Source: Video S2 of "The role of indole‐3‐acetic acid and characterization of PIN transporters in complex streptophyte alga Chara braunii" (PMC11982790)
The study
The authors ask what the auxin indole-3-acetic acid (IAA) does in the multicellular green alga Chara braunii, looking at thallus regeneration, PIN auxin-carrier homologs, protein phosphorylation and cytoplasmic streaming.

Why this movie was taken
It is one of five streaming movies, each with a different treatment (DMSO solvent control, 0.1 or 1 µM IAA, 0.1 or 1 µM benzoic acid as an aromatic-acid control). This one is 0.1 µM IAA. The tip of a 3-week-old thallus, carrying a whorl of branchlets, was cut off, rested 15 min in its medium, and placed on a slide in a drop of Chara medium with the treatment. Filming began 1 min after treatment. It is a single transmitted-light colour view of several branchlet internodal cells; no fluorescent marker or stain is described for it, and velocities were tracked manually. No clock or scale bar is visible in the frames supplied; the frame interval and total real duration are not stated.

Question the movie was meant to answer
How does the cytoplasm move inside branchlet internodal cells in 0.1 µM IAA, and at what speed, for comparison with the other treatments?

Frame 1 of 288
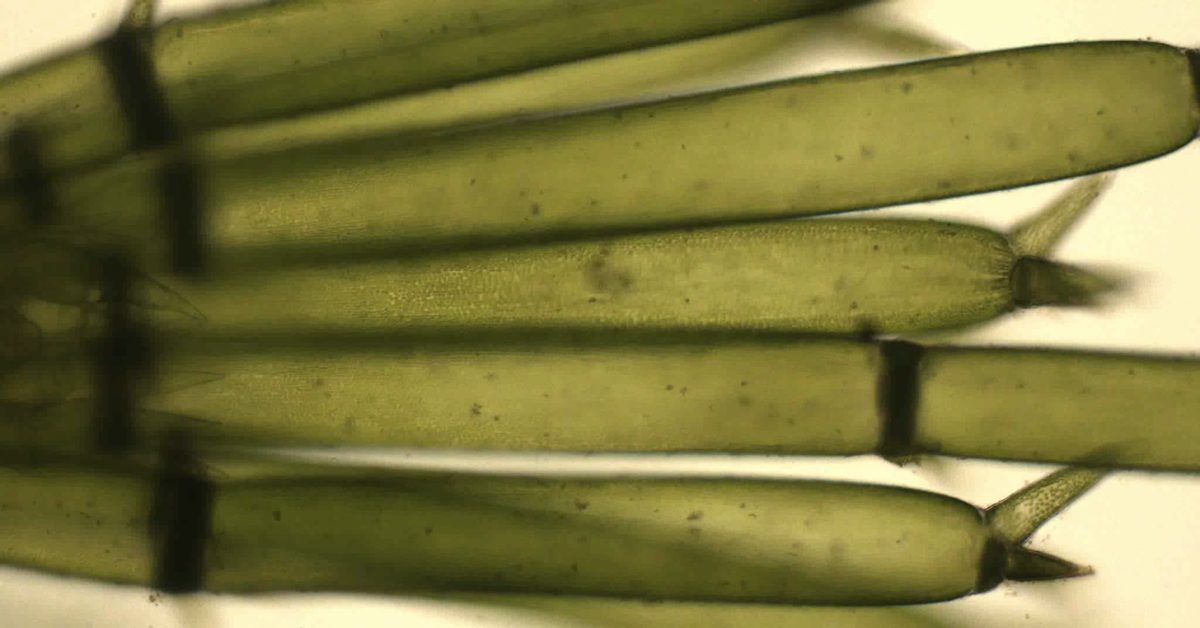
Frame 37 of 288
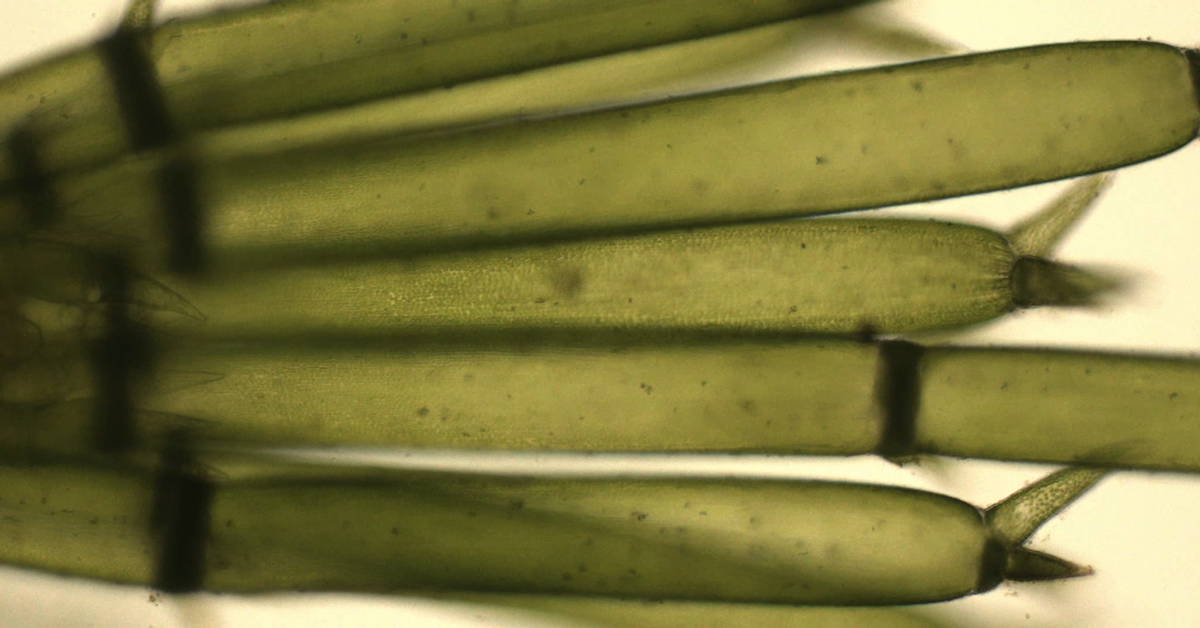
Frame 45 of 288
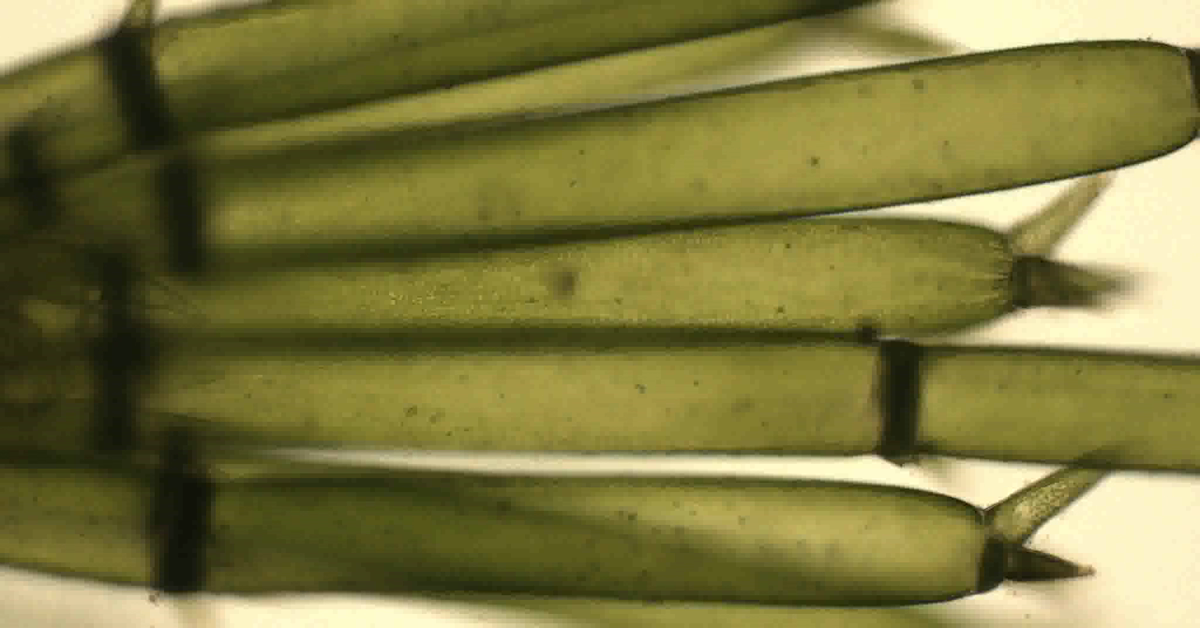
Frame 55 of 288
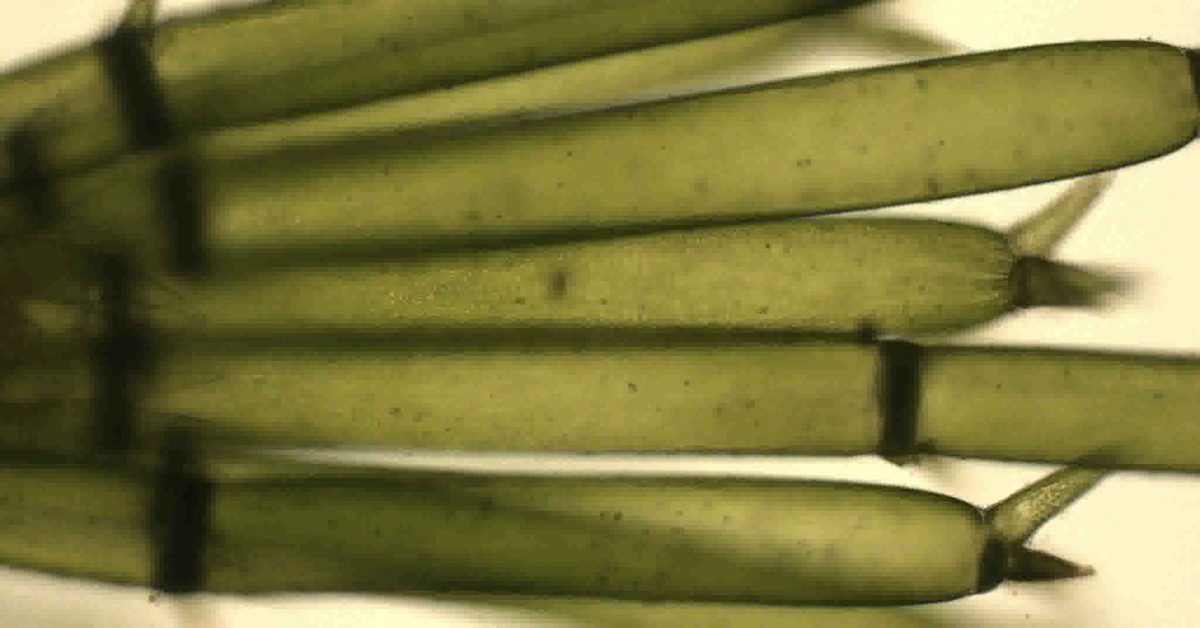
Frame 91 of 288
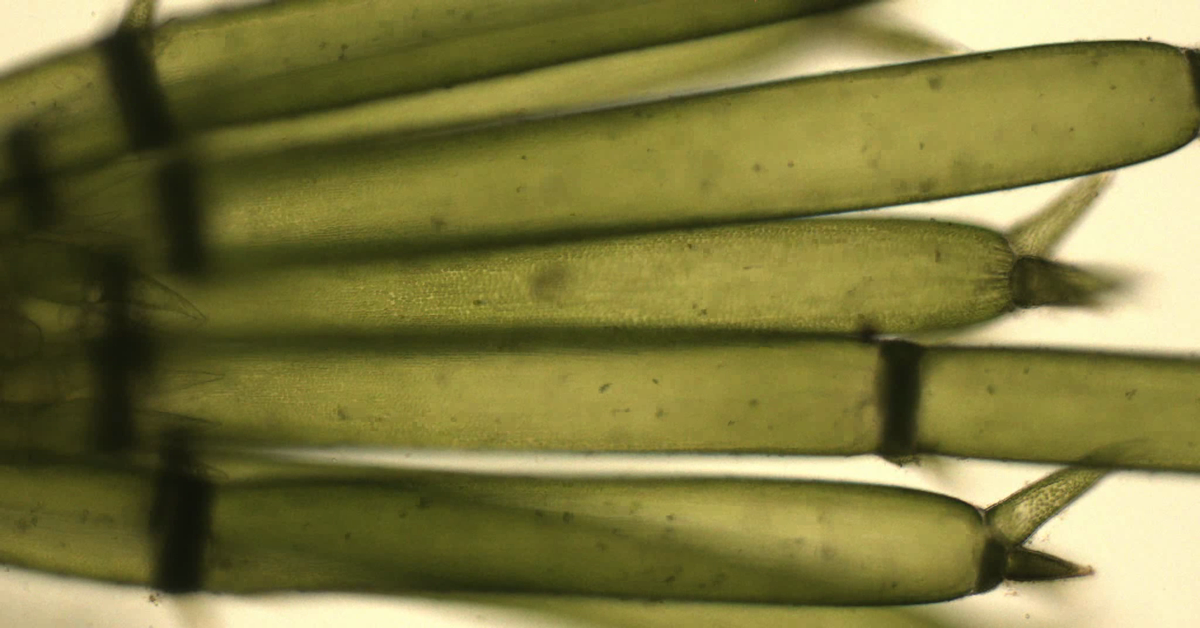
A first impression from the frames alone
The body reverses by a smooth, nearly uniform change of velocity, as if crossing the flow profile at a steady rate. The notes record the reversal but not its form. By eye on the close-ups, the body starts at roughly three quarters of the speed of nearby baseward specks. It slows gradually to rest around frames 85-110, then speeds up tipward to a bit under half of stream speed by the end, while the stream itself never reverses. Velocity changes in the same direction throughout, with no jump. In characean cells the vacuolar sap is sheared between the two limbs, so a smooth passage through zero would follow if the body moved steadily across the shear, from near the baseward limb toward the tipward one. Possible causes (inference): slow sedimentation or buoyancy, a secondary cross-flow from helical streaming, or lift on a large body. If so, the body is a natural probe of the vacuolar velocity profile and of exchange between the two limbs, which the background does not mention.

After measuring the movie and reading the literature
Tumbling body reverses direction inside algal cell
In one Chara branchlet cell, a single large irregular body slows, stops and moves back while the specks in focus around it keep streaming one way, and it turns over as it goes, probably because it drifts between opposite-moving parts of the cell's sheared fluid.

Characean cells carry two opposed streams along their walls, and the sap of the central vacuole is sheared between them (established). A large body crossing that shear should slow, stop and return. One body in one cell of this movie does this.

It is a single object, followed in all 288 frames. It begins moving baseward at 1.33 px/frame, rests near frame 100 and ends moving tipward at 0.73; the midpoint of its edges agrees. In-focus specks beside it stay baseward, at 1.2-2.2 px/frame, in all five time windows. The stage does not drift. The smooth reversal is real. The 'nearly uniform' change is not: acceleration falls about seven-fold, and a constant-acceleration fit misses by 4.9 px rms against 1.1 for a quartic.

The first reader missed that the body turns over. It is broad, narrow and dark at frame 55, broad at 118, narrow at 232, then broad again, and its sharper side alternates, apart from one stretch where a speck crosses it. If sharper means nearer, the near edge moves baseward each time, as shear would make it. But the numbers fit only loosely. Passive rotation in the textbook profile gives the right order of time, yet just 1 of 144 plausible settings matched both later views, and the observed quarter-turns (63, then 114 frames) are more unequal than the model's. The body may be lobed or deforming, or the flow less simple.

At one projected place (x=605, same y) it moves at -1.36 at frame 2 and +0.58 at frame 247. If flow is steady, its depth changed. Depth itself was not measured. The far, tipward stream appears only as faint tracks with a weak correlation peak, where the near stream gives a strong one. Why it crosses is untested: settling at a changing rate, push-off from the near wall, or secondary flow all remain. Steady drift is disfavoured rather than excluded.

Elsewhere, one of four other movies gives a tentative match. In Video S5 aggregates at the neutral line turn over, and one slowly reverses, but the speed is not monotonic and identity is uncertain where they touch. No clear match was noticed in 15 cells of S1, S3 and S4.

The paper reports only hand-tracked speeds by treatment. Vacuolar shear and tracers for it are already known. What remains new is one native body seen reversing and turning in it: a modest instance of known physics, saying nothing about auxin.

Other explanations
1. Steady settling or buoyancy (the reader's 'steady rate'): against it, acceleration falls about 7-fold and inferred crossing slows about 10-fold; wall hindrance or a different flow profile could rescue it. 0.2.
2. Push-off from the near wall as the body swings edge-on: for, fastest inferred departure at f1-55 coincides with the first turn; against, motion goes on after f60 and nothing here tests it. 0.3.
3. Helical bands or secondary flow: documented for characean vacuoles (PMC4590424) but small in amplitude. Axial position alone cannot explain it. 0.2.
4. Settling at a changing rate, or a mixture of these: 0.2.
5. Unsteady or reversing flow at the body's depth: near specks are steady, but flow at depth was not measured. 0.1.
6. Two different objects 0.03; shape artefact 0.02 (edge midpoint agrees); body outside the cell or tethered 0.08; refocusing unlikely, as near chloroplast rows stay sharp in well-encoded frames.
7. 'Turning over' is really deformation or overlap of several pieces: the body looks lobed at the start and the failed joint timing keeps this open. 0.2.
(Items overlap; figures do not sum to 1.)

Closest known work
Nearest: PMC4590424 (opened, passages), 'A physical perspective on cytoplasmic streaming': two opposed limbs drive a shear flow in the characean vacuole, with a step-boundary solution, helical secondary circulation, and confirmation by visual tracking, laser Doppler and MR velocimetry. Same: the shear this body appears to cross. What is left as new: a single large native body seen reversing and turning over in it; no new principle.
PMC4690613 (opened, passages): injected nanoparticles tracked in Nitella vacuole and cytosol; cites the sigmoidal vacuolar profile of Kamiya and Kuroda. So tracers of vacuolar flow are not new. Differs: tiny injected tracers, no large tumbling body in the passages read.
PMC4958633 (opened, passages): characean methods review, nothing matching in the passages read.
PMC12086157 (search result only): detached Chara chloroplasts carried with the endoplasm.
PMC5869621 (search result only): rods in shear near a wall.
No paper in ten searches reported this, but they cover open-access titles and abstracts only; older characean literature is mostly outside them.

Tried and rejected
Constant acceleration: rejected. Stage drift: none. Apparent frame-by-frame steps: codec repeats. Velocity set by axial position alone: rejected. Rotation rate as an independent shear gauge: my first comparison used a few favourable settings; the full grid gave joint agreement in 1 of 144 and no second edge-on view within the movie in 42 of 144, so the claim that two readings of shear agree is withdrawn. Far-limb correlation away from the body: weak, faint tracks only; an earlier version was contaminated by the body. Blur as a depth gauge: edge-on width 5.6 to 6.9 px and peak darkness about 60 to 46 from f55 to f232 fits going deeper, but is confounded by orientation and compression. Checks returned no output and a check failed; redone as 33, 32, 41 and 43, and 37. The S4 V-shaped track has a sharp kink, may be two objects, and was not counted.

